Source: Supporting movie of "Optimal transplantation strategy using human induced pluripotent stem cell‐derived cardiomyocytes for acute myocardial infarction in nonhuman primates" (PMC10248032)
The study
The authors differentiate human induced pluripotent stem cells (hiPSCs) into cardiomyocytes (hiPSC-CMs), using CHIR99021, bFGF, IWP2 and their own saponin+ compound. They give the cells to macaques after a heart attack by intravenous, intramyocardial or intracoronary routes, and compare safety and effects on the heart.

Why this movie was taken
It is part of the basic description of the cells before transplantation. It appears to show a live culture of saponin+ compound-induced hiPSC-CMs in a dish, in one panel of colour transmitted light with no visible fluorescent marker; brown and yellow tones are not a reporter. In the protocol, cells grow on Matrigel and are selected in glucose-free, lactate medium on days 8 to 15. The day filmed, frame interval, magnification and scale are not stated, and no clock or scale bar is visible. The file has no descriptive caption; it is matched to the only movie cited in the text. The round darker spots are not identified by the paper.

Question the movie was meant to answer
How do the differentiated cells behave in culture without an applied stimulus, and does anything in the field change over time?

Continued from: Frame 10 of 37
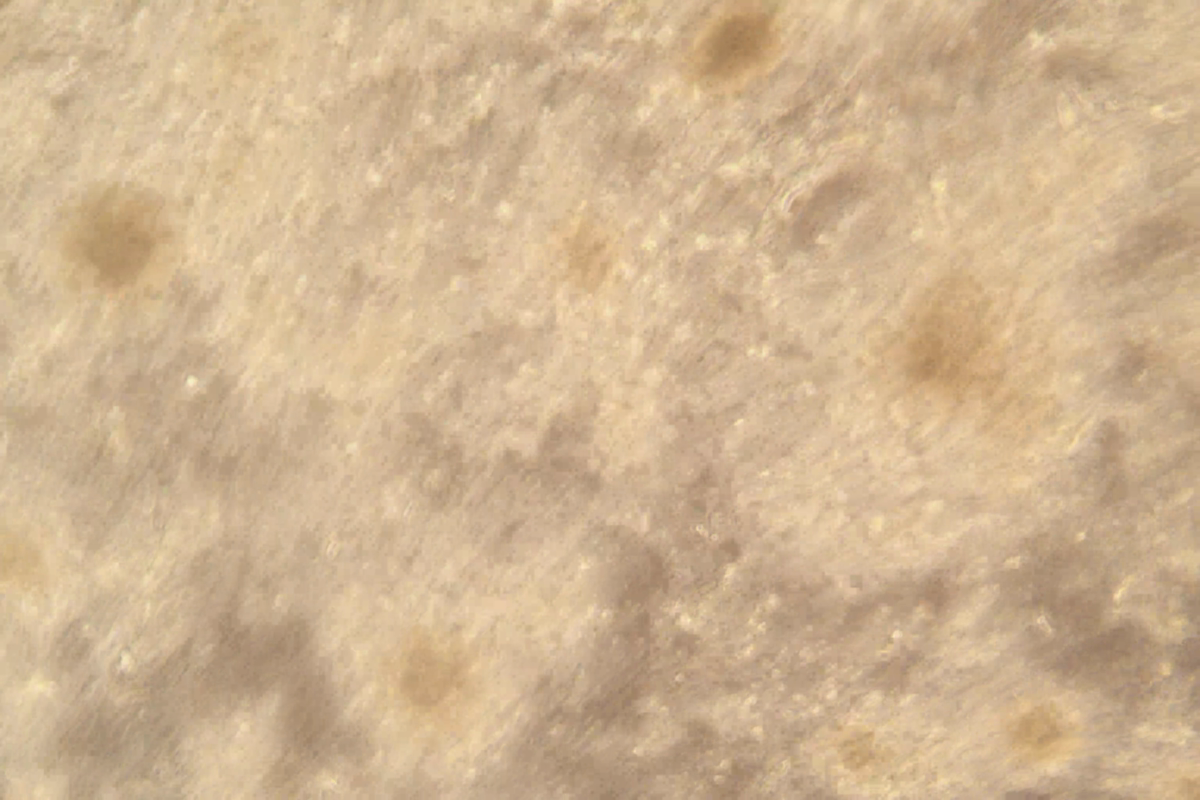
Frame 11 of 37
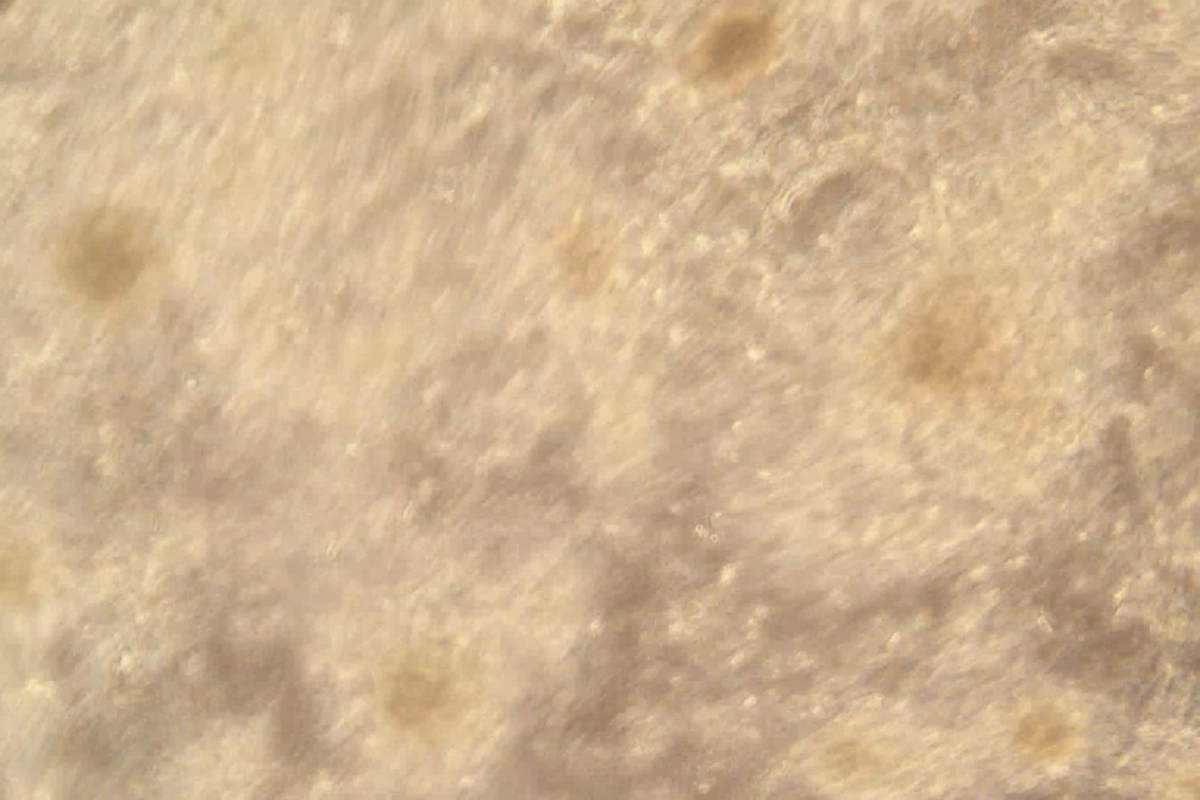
The sheet lengthens further, most simply because its cardiomyocytes are relaxing and stored elastic tension is drawing the tissue back out. The left, left-edge and lower-left mounds all swing clearly toward the lower left, and the central mound follows by about half as much. The top and right-hand mounds barely move, while the larger lower-right mound and the folds near the right edge shift right. Displacement therefore falls off across the sheet and reverses at its far side, so the tissue between is stretched, not carried along whole. Refractile bodies on the left hold their places.

The upper-left and central tissue, granular a moment ago, is now streaked and probably moving fast, while the upper right has regained granular texture and probably slowed. This resembles the outward stroke of frame 8, again after an inward one, so the same pattern of deformation recurs. Calcium removal and cross-bridge detachment would explain it, but passive pulling from outside the field remains possible.

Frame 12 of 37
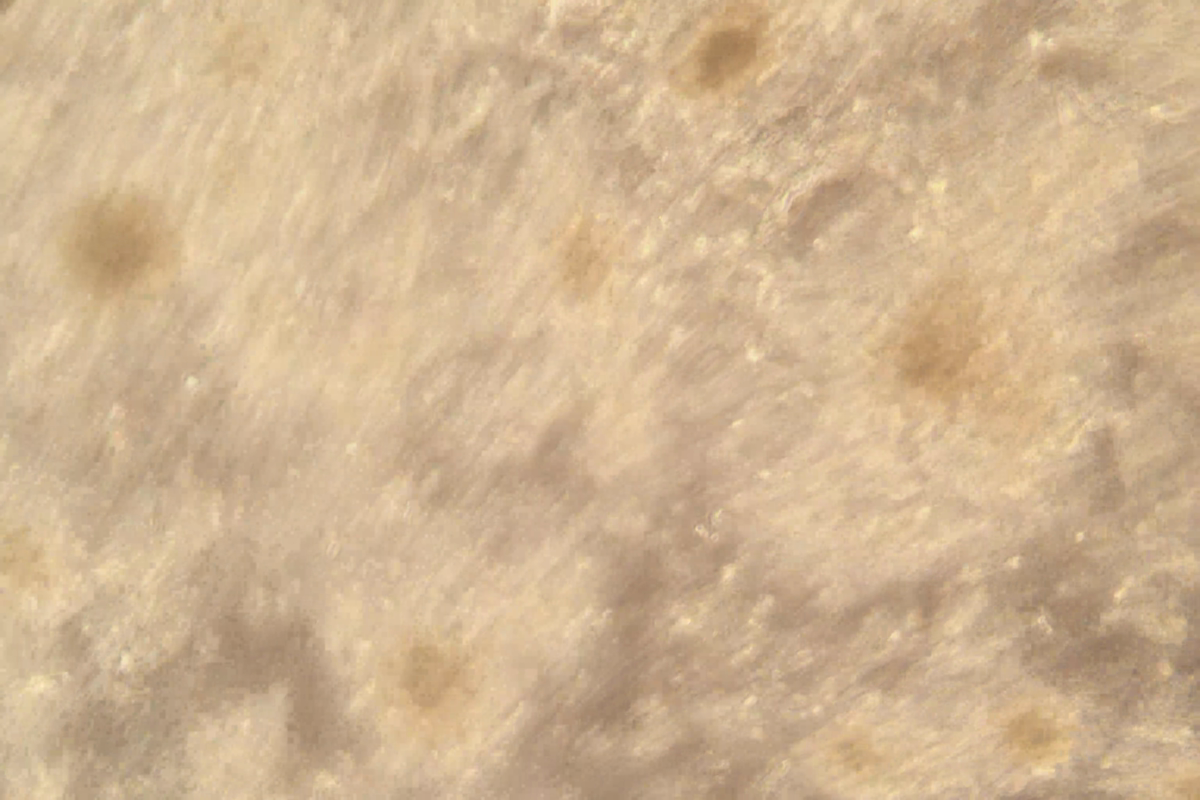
The sheet shortens again, most simply because its joined cardiomyocytes have started another unstimulated contraction straight after the last recoil. The left, left-edge and lower-left mounds move toward the upper right, while the larger lower-right mound and the folds near the right edge shift left. The top mound moves about as far as the left one, toward the lower left, and the right-hand mound goes the same way by less. Opposite sides therefore converge on tissue around the central mound, which barely moves, much as in frame 4. Inward pull from both sides may balance there, or the mound may have turned back between samples; firm anchorage is unlikely because it moves freely in other intervals. Refractile bodies on the left again stay put.

Upper-left and central tissue is streaked, so it is probably in mid-stroke, whereas lower-left tissue is mottled and granular, as in frames 4 and 7, so it has probably slowed first. Regions therefore still differ in phase; either later activation or passive pulling could do this. Earlier, a mixed stroke separated recoil from the next shortening; its absence here may reflect sampling as much as irregular beating.

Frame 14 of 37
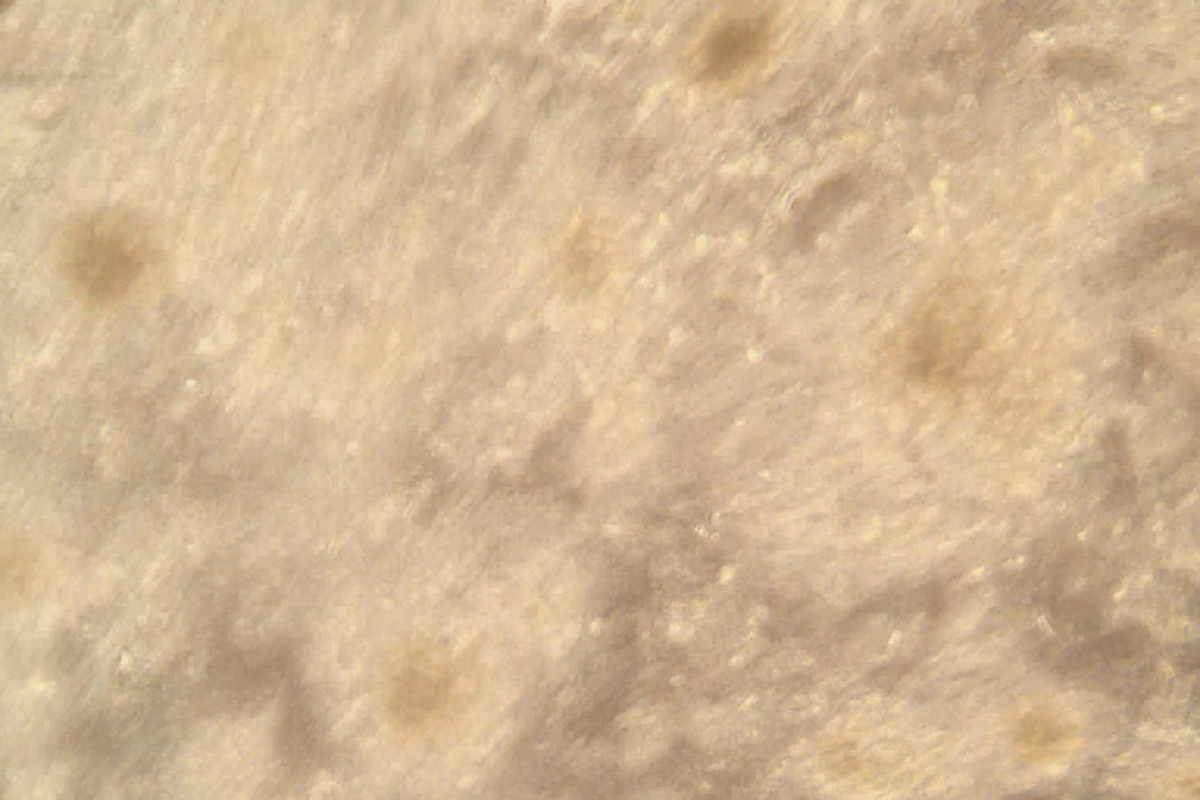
The sheet lengthens and then holds its size while its parts change direction, most simply because its cardiomyocytes recoil later on the left than on the right. First the top, central and right-hand mounds move toward the upper right and the larger lower-right mound and right-edge folds shift right, while the left mound barely moves. Then the left and lower-left mounds swing clearly toward the lower left, with the left-edge mound following only slightly, as the central mound turns back most of the way and the top and right-hand mounds turn partly back. The central mound thus travels out and returns, ending close to where it began, and refractile bodies on the left stay fixed.

The same right-then-left order followed shortening in frames 5 and 6, which supports reading frame 6's shared shift as late recoil of the left side. A recurring order fits later excitation or slower calcium removal on the left, but a more compliant left side or coarse sampling could also produce it. As the right side turns back its tissue streaks again, either from passive pull by the recoiling left or from the next contraction starting.

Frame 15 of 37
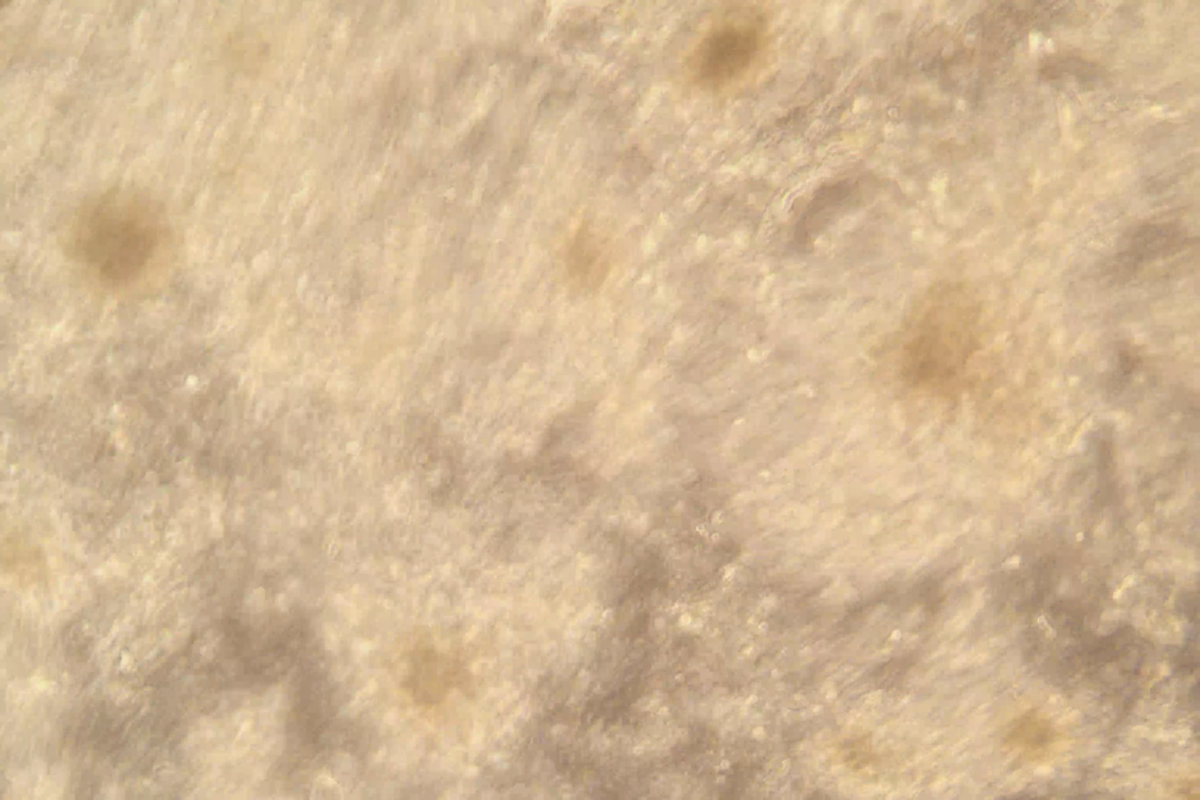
The sheet shortens again, most simply because its cardiomyocytes have begun another unstimulated contraction. The left, left-edge and lower-left mounds reverse their recoil and move toward the upper right, while the top and right-hand mounds continue toward the lower left, and the larger lower-right mound and right-edge folds shift left. The central mound stays nearly still between them, and refractile bodies on the left hold their places.

Because the right side keeps going in the direction it had already taken up, its late turn in frame 14 was probably the start of this stroke, though passive pull from the left could have added to it. The right also led shortening in frame 10, so it may be activated earlier; slower calcium removal on the left alone would not explain a lead in both phases. Coarse sampling and uneven stiffness remain alternatives.

Lower-left tissue regains granular texture while upper-left tissue stays streaked, as in frames 4 and 7, so the lower left has probably slowed first.

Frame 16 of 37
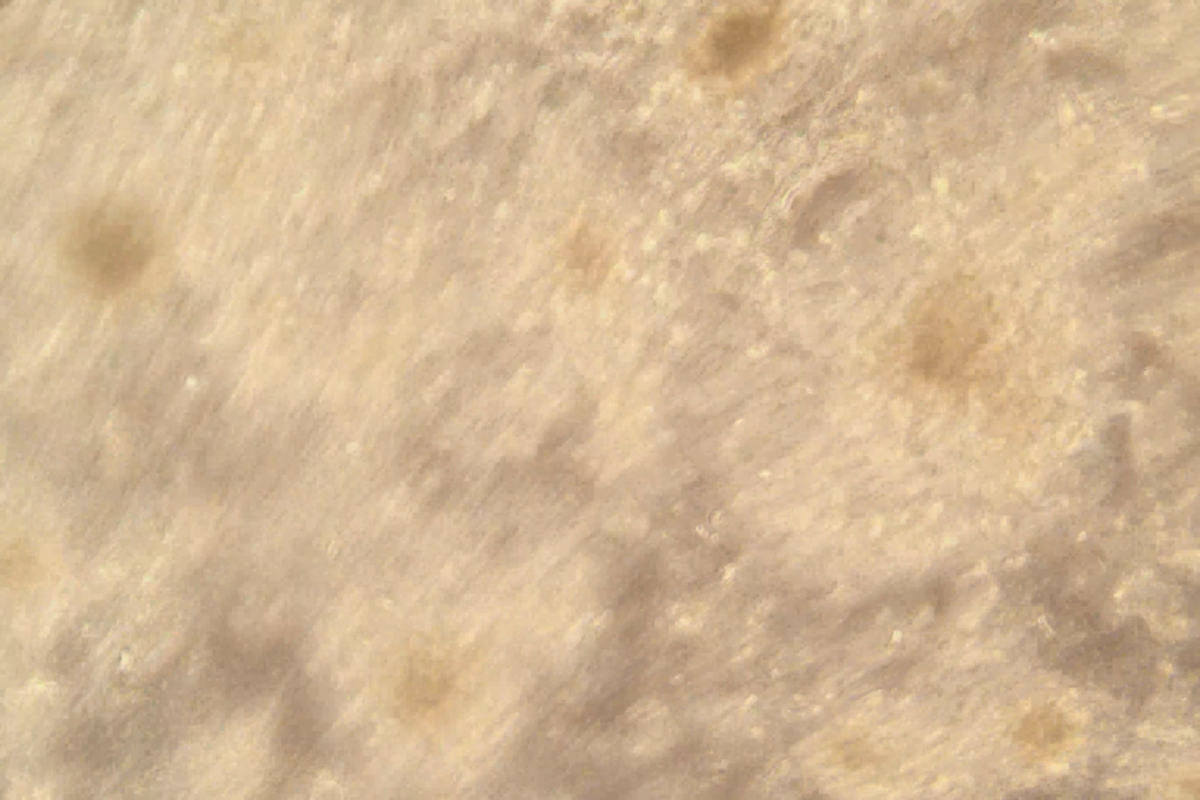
The sheet lengthens again, most simply because its cardiomyocytes are relaxing and elastic tension stored in the last contraction is drawing the tissue back out. The left, left-edge and lower-left mounds move toward the lower left, while the top and right-hand mounds move toward the upper right and the larger lower-right mound and right-edge folds shift right. The central mound hardly moves.

The lower-left tissue, granular at the end of shortening, is now smeared along its path, yet refractile bodies within it stay compact and in place. That argues against defocus or a shaken dish and points to fast-moving tissue.

Both sides recoil within one interval, as in frame 8, so the right-then-left recoil of frames 5–6 and 14 is not resolved in every cycle. Even so, upper-right tissue is granular while the left stays streaked, so the right has probably slowed first. Earlier activation there remains possible, as does a stiffer right side settling sooner. Calcium removal and cross-bridge detachment are still inferred.

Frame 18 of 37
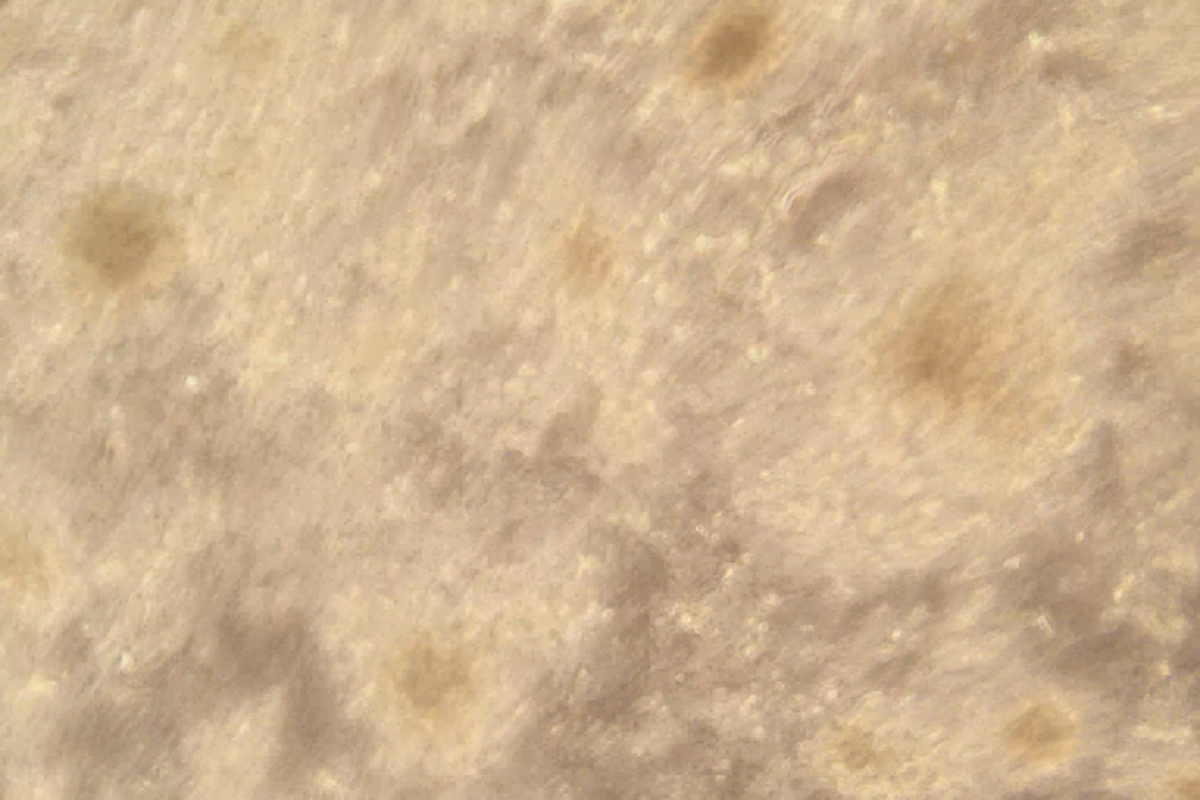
The sheet shortens again and then pauses in overall size, most simply because its joined cardiomyocytes contract in another unstimulated beat whose inward stroke ends last at the left mound. First the top, central and right-hand mounds and the right-edge folds move inward, left or toward the lower left, and the lower-left mound edges toward the upper right, while the left mound stays almost still. Then the left mound moves toward the upper right and the lower-left mound continues, but the top, central and right-hand mounds have already turned back outward, so the two sides' movements nearly cancel. Refractile bodies on the left hold their places.

Frame 10 showed nearly the same order, so a late left side is probably a recurring feature of some beats. The lower left's early start, however, argues against a simple right-to-left activation wave; a curved path, passive pull or coarse sampling could explain it.

Left and central tissue ends granular, so it has probably slowed near a turning point, while the right is streaked. The right-hand mound broadens and darkens only in the second step, as it turns outward. Thickening or a focus shift during the beat stays plausible, but the darkening lags the shortening.

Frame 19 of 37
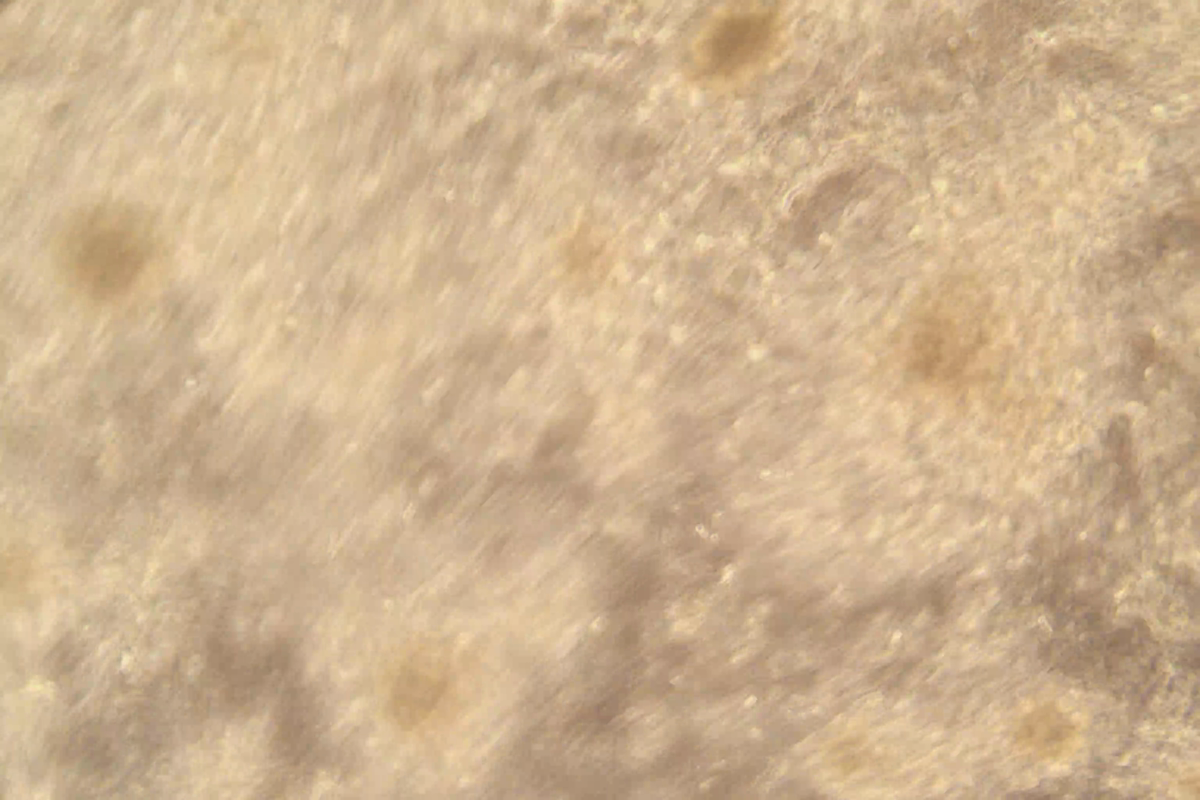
The sheet lengthens again, most simply because its cardiomyocytes are relaxing after the last contraction and stored elastic tension is drawing the tissue back out. The left, left-edge and lower-left mounds move toward the lower left, while the lower-right mound and right-edge folds shift right or toward the upper right and the top mound edges the same way. The central mound hardly moves, and refractile bodies on the left keep their places while tissue around them smears along its path.

Right-side tissue has become granular while the left and centre are streaked, so the right has probably slowed first, as in frames 8 and 16. The left was also late in the preceding shortening. A lag in both phases fits later activation there, but a softer left side pulled along passively could also lag twice.

The right-hand mound narrows and pales, as in frame 8. Its darkening thus often follows the beat, which favours reversible thickening or a focus shift, though frame 5 remains an exception.

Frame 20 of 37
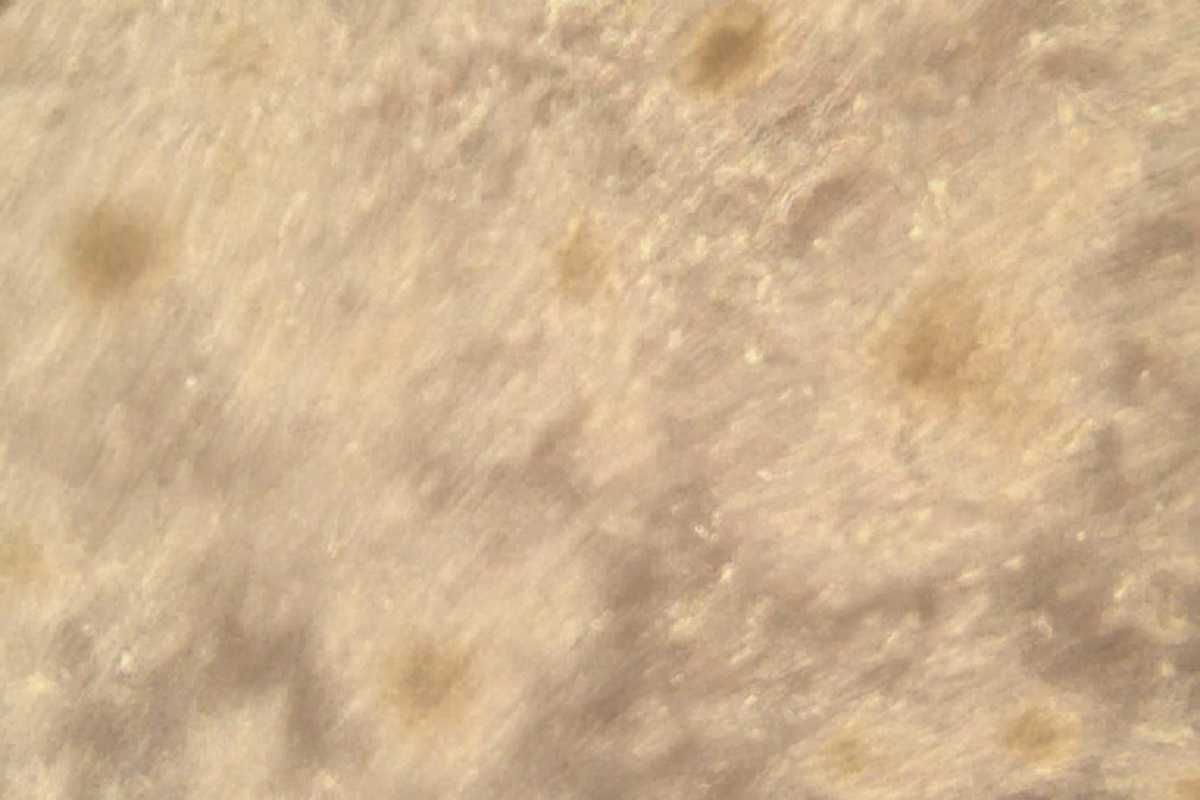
The sheet shortens again, most simply because its joined cardiomyocytes have started another unstimulated contraction. The top and central mounds shift toward the lower left and the right-hand and lower-right mounds shift left, while the lower-left and left-edge tissue moves toward the upper right. Refractile bodies on the left stay compact and in place as that tissue passes them.

The left mound has almost no net displacement, as in the first step of frames 10 and 18, so this uneven start recurs. Yet the tissue around it is still streaked, so it is probably moving, perhaps completing its recoil and turning back between samples. My "late left side" may therefore partly reflect coarse sampling, not just delayed activation.

Right-side tissue, granular at the end of recoil, is streaked again, which fits renewed motion there. The right-hand mound darkens only slightly during this stroke, far less than in frame 7, so its density does not simply follow shortening. Reversible thickening that lags the stroke, a focus shift or motion blur could each contribute. Calcium-triggered myosin pulling remains inferred.

